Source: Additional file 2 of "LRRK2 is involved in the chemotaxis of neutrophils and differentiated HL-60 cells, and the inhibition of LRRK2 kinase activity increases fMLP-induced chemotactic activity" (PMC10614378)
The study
The authors ask whether the kinase LRRK2 has a role in chemotaxis, using bone marrow neutrophils from wild-type and Lrrk2 knockout mice and neutrophil-like differentiated HL-60 (dHL-60) cells.

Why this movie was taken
It belongs to the two-dimensional chemotaxis assays. Cells attached to a coverslip are placed on a Dunn chamber whose outer well holds the chemoattractant fMLP (10 µM for neutrophils). The listed caption describes a dHL-60 figure and does not fit this file; the text order and 80 frames (one per 15 s for 20 min) point to mouse neutrophils, probably Lrrk2 knockout, but the genotype is not labelled and wild type cannot be excluded. Single panel, inverted light microscope, no fluorescent marker. Coloured dots and lines are tracks of individually followed cells; the colours only tell tracks apart. No clock or scale bar is visible in the first and last frames.

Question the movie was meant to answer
How do individual neutrophils of this genotype move when exposed to fMLP, in speed and in direction?

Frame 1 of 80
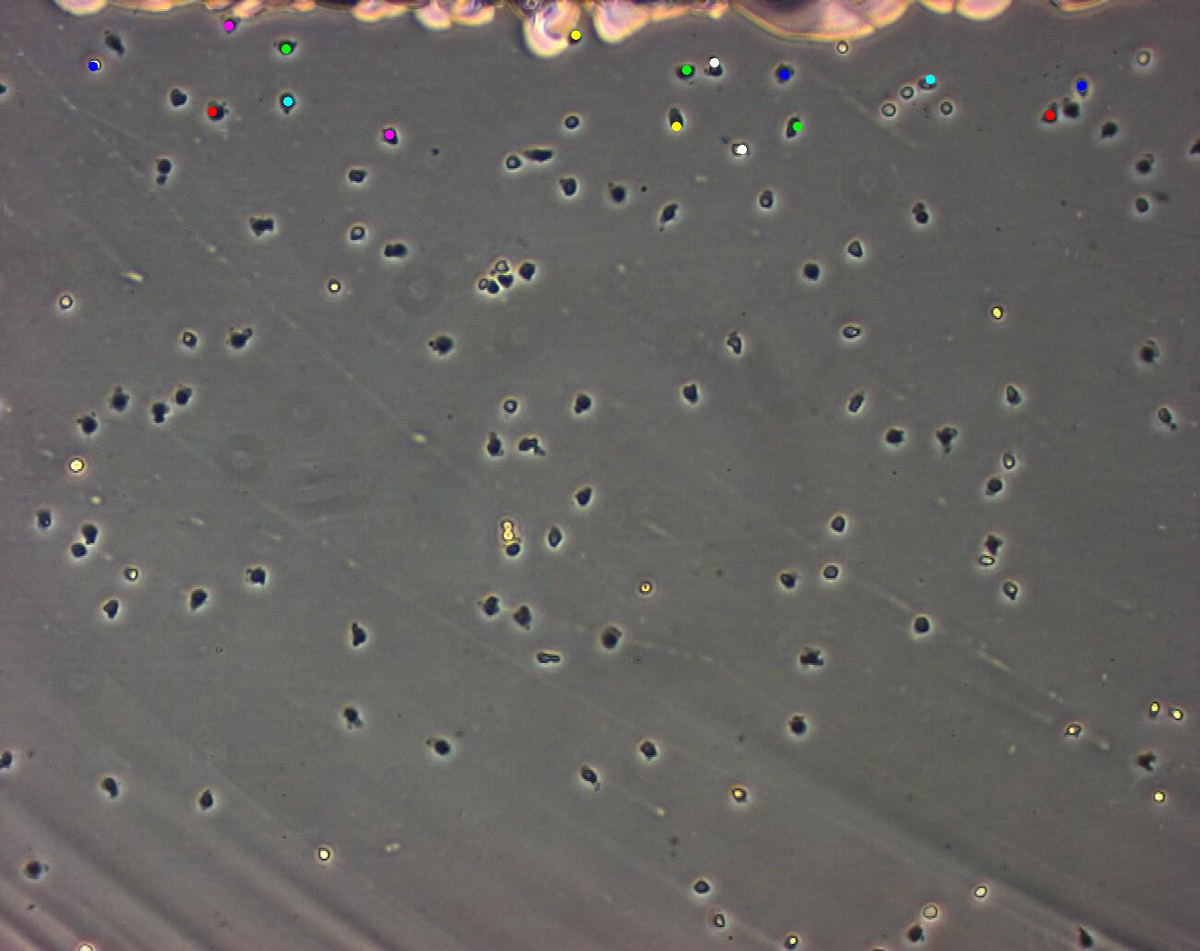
These are mouse bone marrow neutrophils, probably Lrrk2 knockout, attached to glass in a Dunn chamber, where fMLP diffusing from the outer well should build a gradient across the bridge. Neutrophils are known to sense fMLP through G-protein-coupled formyl peptide receptors. Stronger signalling on one side drives PI3K and Rac to build a branched-actin front, while RhoA and myosin II contract the rear, so a small difference in receptor occupancy becomes directed crawling. LRRK2 phosphorylates Rab GTPases that steer membrane traffic, so its loss could plausibly affect polarity, adhesion or turning. The movie can separate how fast the cells crawl from how well they aim.

At the start, many cells are already activated or polarising: they are flattened, phase-dark and irregular, some elongated or with a small knob that may be a protrusion or a trailing uropod. Their long axes point in different directions, so the population shows no common heading yet. Other cells are round with bright or ring-like outlines; they are thicker, and may be contracted, weakly attached, unresponsive or dying. A few touch in small clusters. The 16 followed cells all lie near one chamber edge and have no paths yet. Which side holds the fMLP is not marked, but in companion dHL-60 movies of this assay cells cross the bridge from the same kind of edge to the opposite one, so the fMLP probably lies on the far side.

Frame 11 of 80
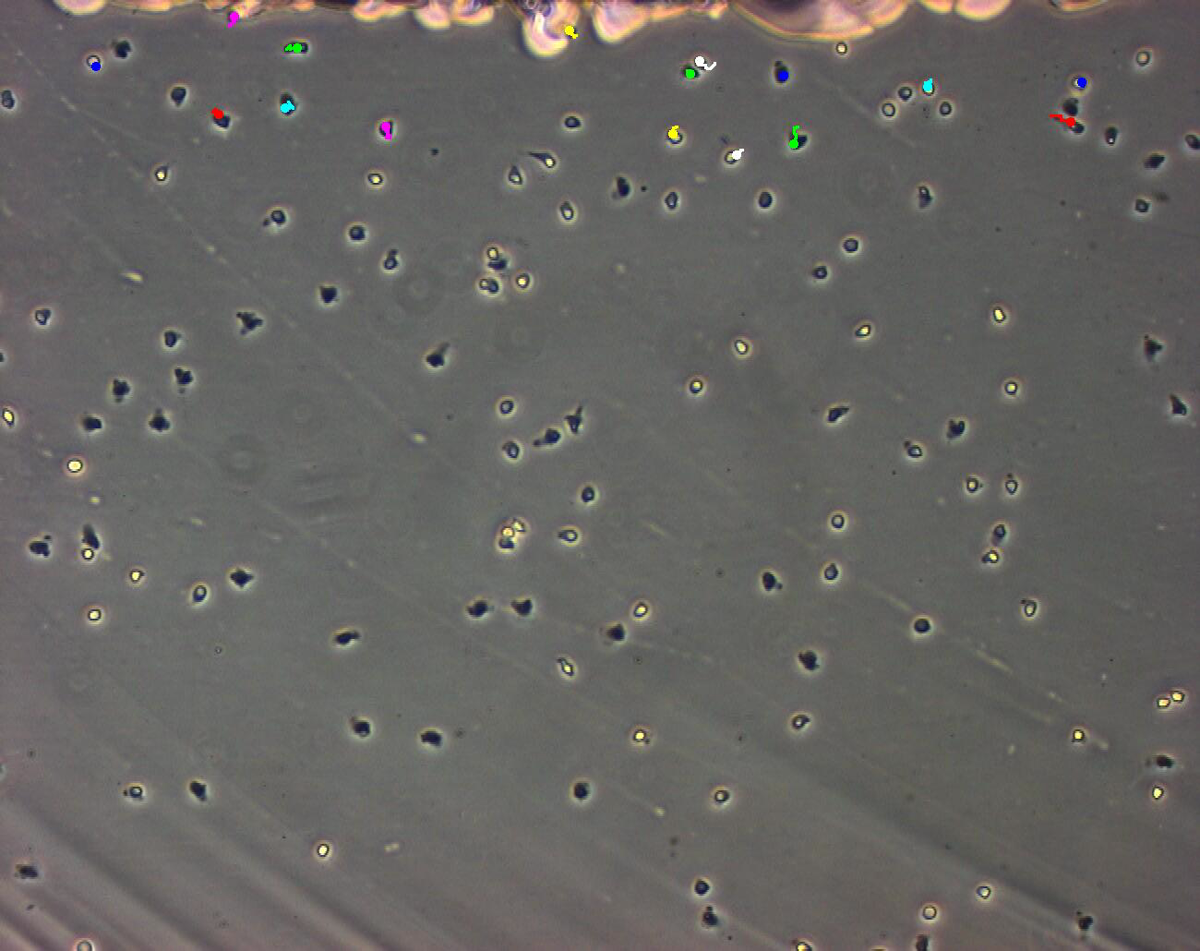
The neutrophils are remodelling their shape vigorously but travelling little. Over 2.5 minutes most followed cells shift by half a body length or less. One goes about a full body length, crawling mainly along the chamber edge, and the headings remain mixed. Actin protrusion and myosin contraction are therefore probably active without a stable front-rear axis. The gradient may still be forming, since Dunn chambers are reported to form a linear gradient within one hour of set-up (PMC3001854); weak adhesion or poor polarity from LRRK2 loss would look similar.

Among the unfollowed cells, several that were flat and dark round up and turn bright as they thicken, and some stay that way. Others reverse: one in mid-field rounds up, then spreads again into an elongated cell within about a minute. The outlines change in opposite directions in neighbouring cells while the glass scratches stay equally sharp, so focus alone is not the cause. This probably reflects cycles of adhesion loss and re-spreading, so a bright, round outline need not mean a dying or unresponsive cell.

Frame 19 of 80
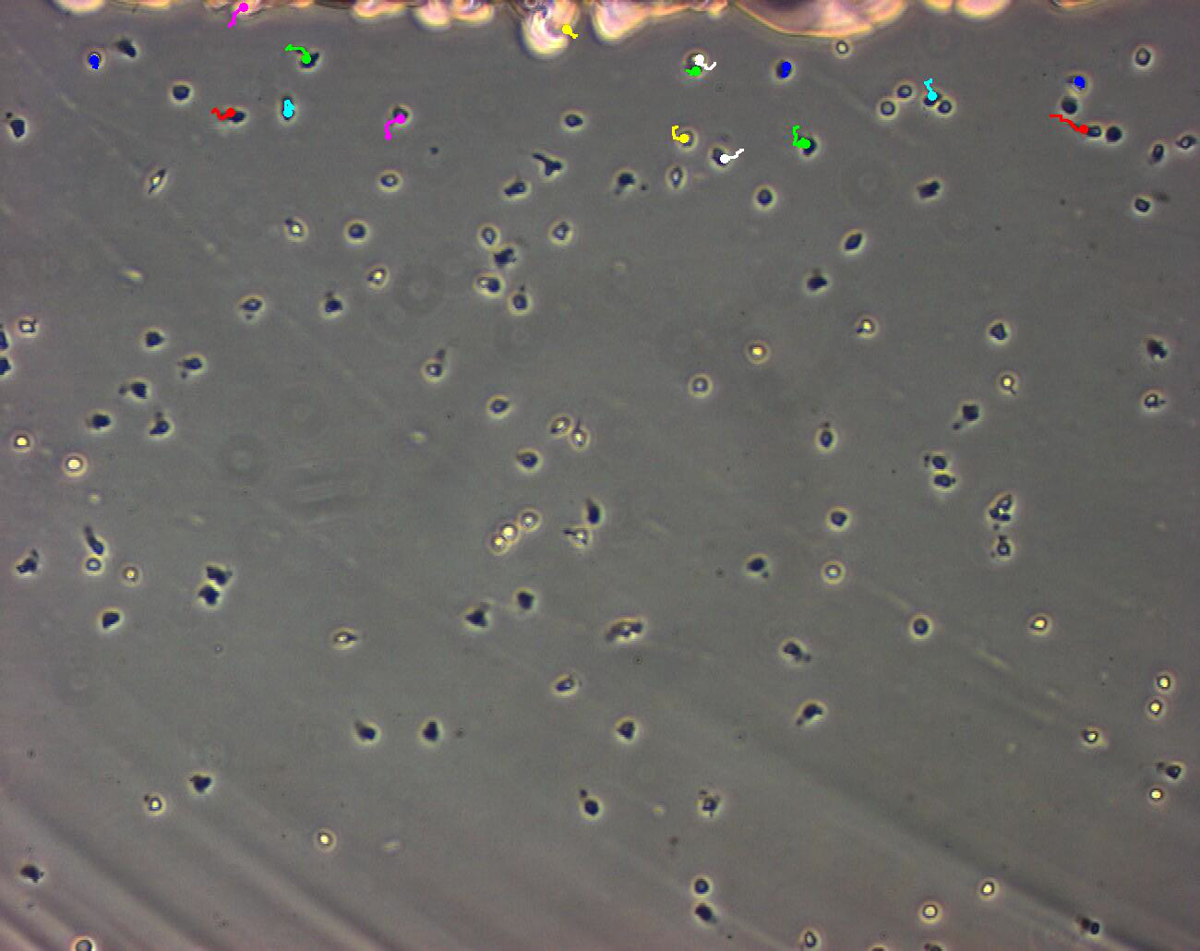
The neutrophils are now turning more of their shape change into crawling, but still without a shared heading. Over these two minutes many cells shift by about a body length. Several mid-field cells move away from the chamber edge, while others go toward or along it. About half the followed cells step in the same direction along the edge, one goes the opposite way, and about five barely move. That is across, not along, a gradient perpendicular to this edge, so it is not evidence of chemotaxis.

One mid-field cell shows polarity failing: its body moves away from a thin tail, probably a uropod or retraction fibre, then rounds up and turns bright. Meanwhile, several round, bright cells flatten and darken, further supporting reversible adhesion. Front protrusion and rear contraction probably couple only briefly.

A few neighbours crawl into contact. Chance meetings could explain this; in other settings neutrophils attract one another with LTB4, but nothing here tests that.

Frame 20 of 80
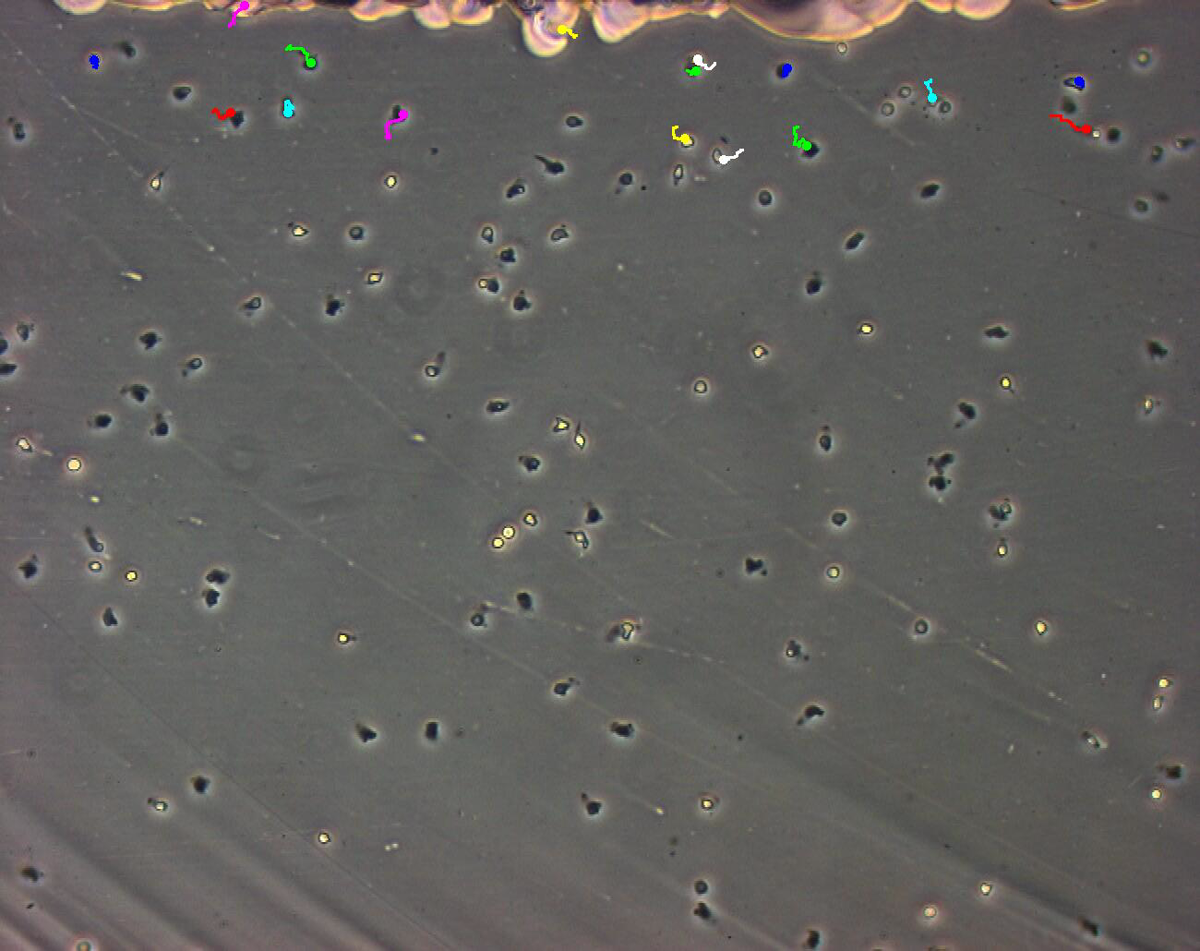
The neutrophils keep reshaping over these 15 seconds, but their bodies advance only a fraction of a cell length and still share no heading. Near the tracked group, a three-armed cell becomes an elongated body with one thin tail, as if one protrusion had won and the others retracted. Farther from the chamber edge, a compact triangular cell stretches out parallel to that edge, and one cell of a touching pair extends a lobe sideways. Such changes fit fast actin turnover, with fronts probably competing before one stabilises. Whether fMLP biases the winner cannot be judged from one interval.

The sudden brightening of many rounder cells is not mass detachment: scratches on the glass sharpen simultaneously, so focus has shifted. Rounding and re-spreading are therefore better judged by outline than by brightness here.

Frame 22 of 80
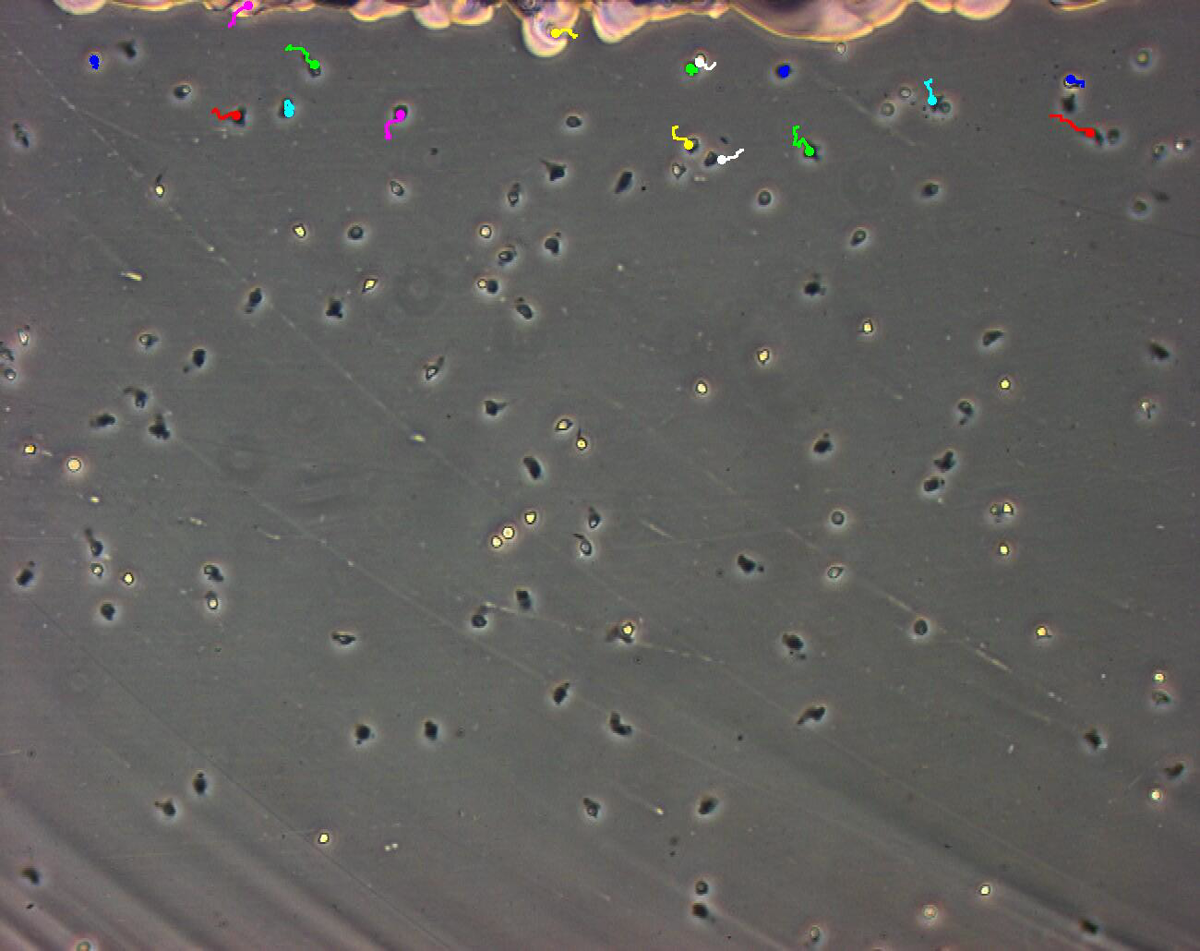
The neutrophils are rebuilding their front-rear axes faster than they use them to travel. The cell near the tracked group that had resolved to a body with one tail is broad and angular again 30 seconds later, so its apparent winning protrusion was only transient, contrary to what I suggested last time. Another cell, farther from the chamber edge, does better: its body moves a fraction of its length away from a small rear remnant and becomes compact and dark, as expected when rear contraction follows the front.

Cells also change thickness in both directions while the scratches stay similarly sharp, so focus alone is unlikely to explain it: some round cells spread into flat shapes as the lower cell of a touching pair rounds up. That pair draws slightly apart, so contact need not bind them.

Followed cells make only small steps, several away from the edge and one back along it. Motility is active, but directional bias remains unproven.

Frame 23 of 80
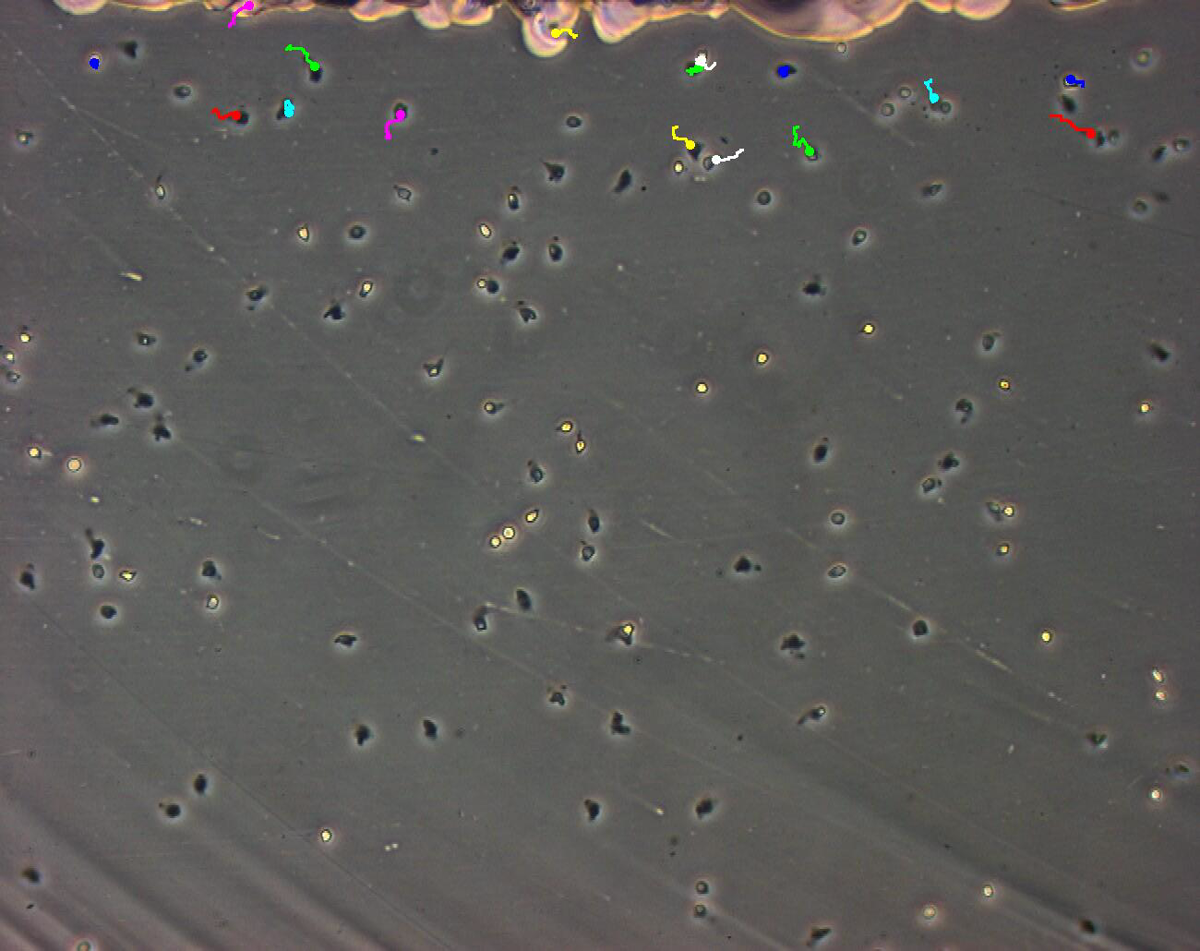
Several neutrophils in the middle of the field now show matching polarity and movement: each carries a small knob or tail on the side facing the chamber edge, while its body edges away by a fraction of a cell length. Scratches on the glass stay put, so this is not stage drift. The knobs are therefore probably uropods, with myosin contraction following an actin-rich front. This hints at a shared local heading away from the edge, but a few cells elsewhere step back toward it and the fMLP side is unmarked, so it is not yet chemotaxis.

Other cells change shape without travelling. One flat cell draws its body into a rounder form but keeps its pointed extension, suggesting its rear or an old protrusion stays attached while the body thickens. An elongated neighbour becomes two-horned, probably as protrusions compete, and a ring-like cell flattens and darkens. Followed cells barely advance, so remodelling still outpaces net migration.

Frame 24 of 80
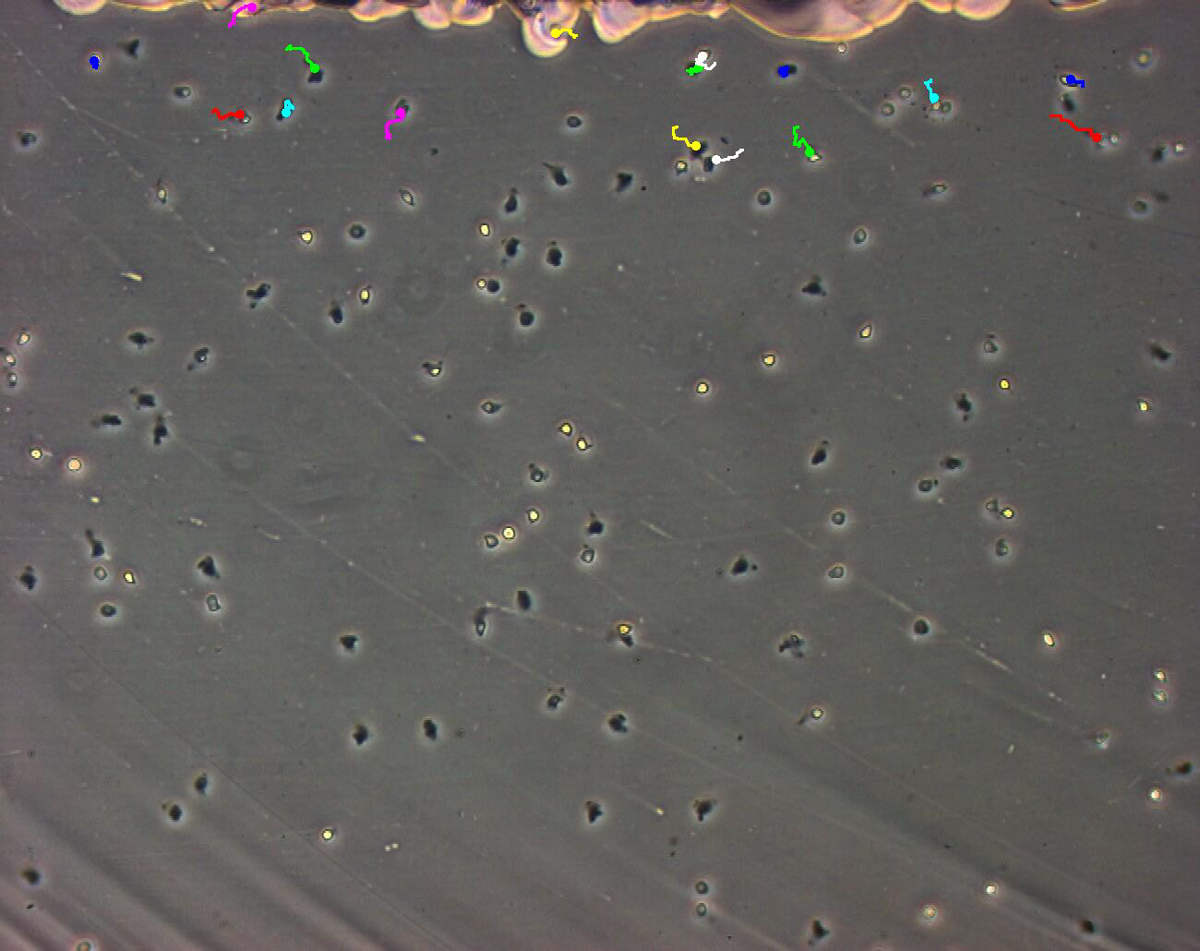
Several mid-field neutrophils keep the polarity seen 15 seconds ago, which strengthens the case for a shared local heading. Near the chamber edge, one stretches a tapered tail toward that edge as its body shifts away, and two neighbours advance about a quarter of a cell length with their knobs still trailing. A lobed cell farther in pulls into a compact body with one small knob on the same side, as expected if myosin contraction retracts competing protrusions and leaves a uropod. With the fMLP side unmarked, this could still be short-lived persistence, and a few cells elsewhere shift slightly toward the edge.

Other cells stay unsettled. The two-horned cell largely loses its long thin horn while its opposite lobe broadens, and another sends lobes sideways. In a row of three rounded cells, one spreads into an angular, flatter shape while its nearest neighbour stays round, so spreading is timed cell by cell. Followed cells barely advance.

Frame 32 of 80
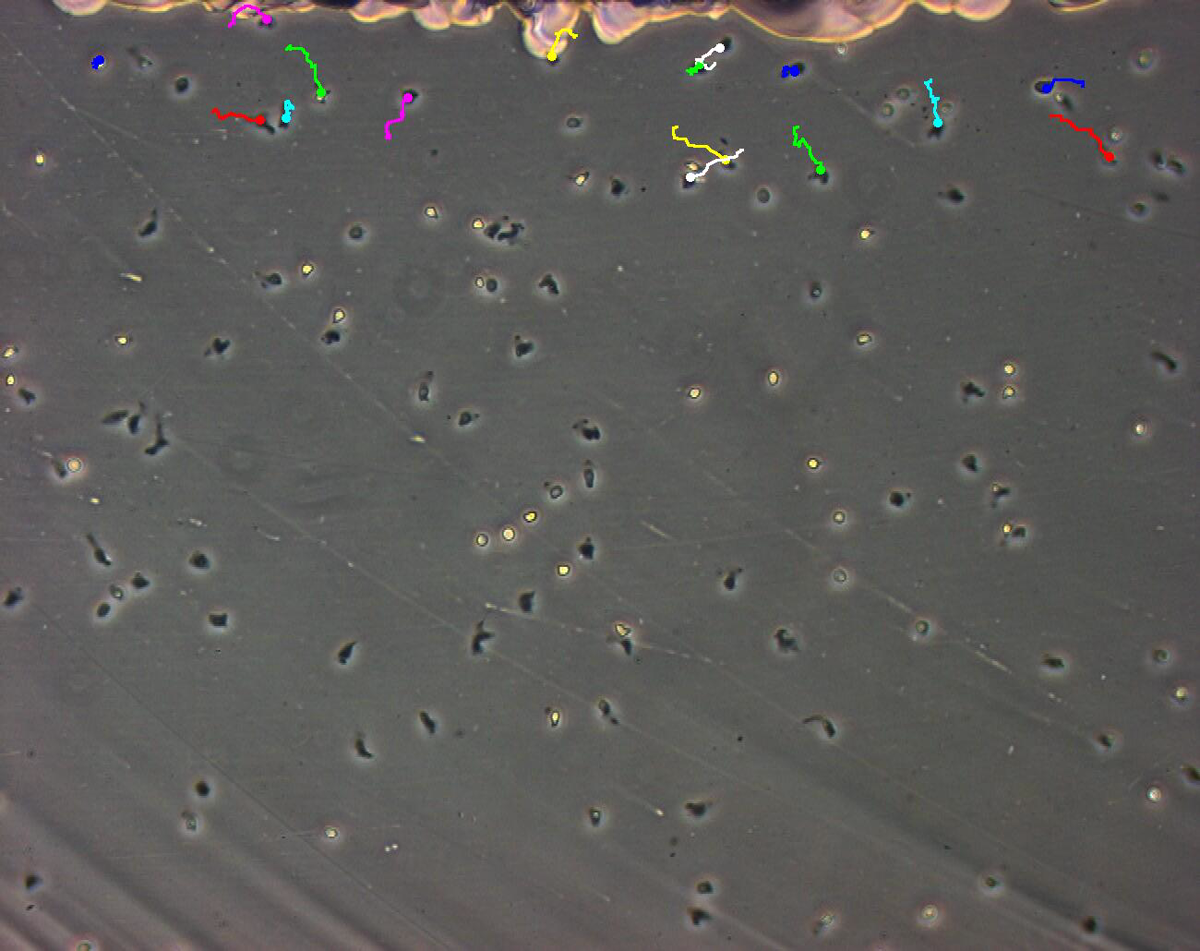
The neutrophils are now converting remodelling into travel, and the bias away from the chamber edge has spread to the followed cells. Over these two minutes most of those advance by roughly a body length or less away from it; two step back toward it and two barely move. Several nearby mid-field cells go about a body length or more the same way. Fronts are probably outlasting earlier protrusions, as expected if the gradient is strengthening. Cells farther across and to one side remain mixed, however, and the fMLP side is unmarked.

Spreading can lead into crawling: two bright, rounded neighbours flatten in turn, and the lower then moves off. In the row of three, the newly spread cell rounds up again while the middle one stays round. Another cell crosses more than a body length to touch a neighbour while remaining bright and compact, so rounding need not mean adhesion is lost.

An upper mid-field cell meets the one ahead, which barely moves; obstruction or chance explains this as well as attraction does.

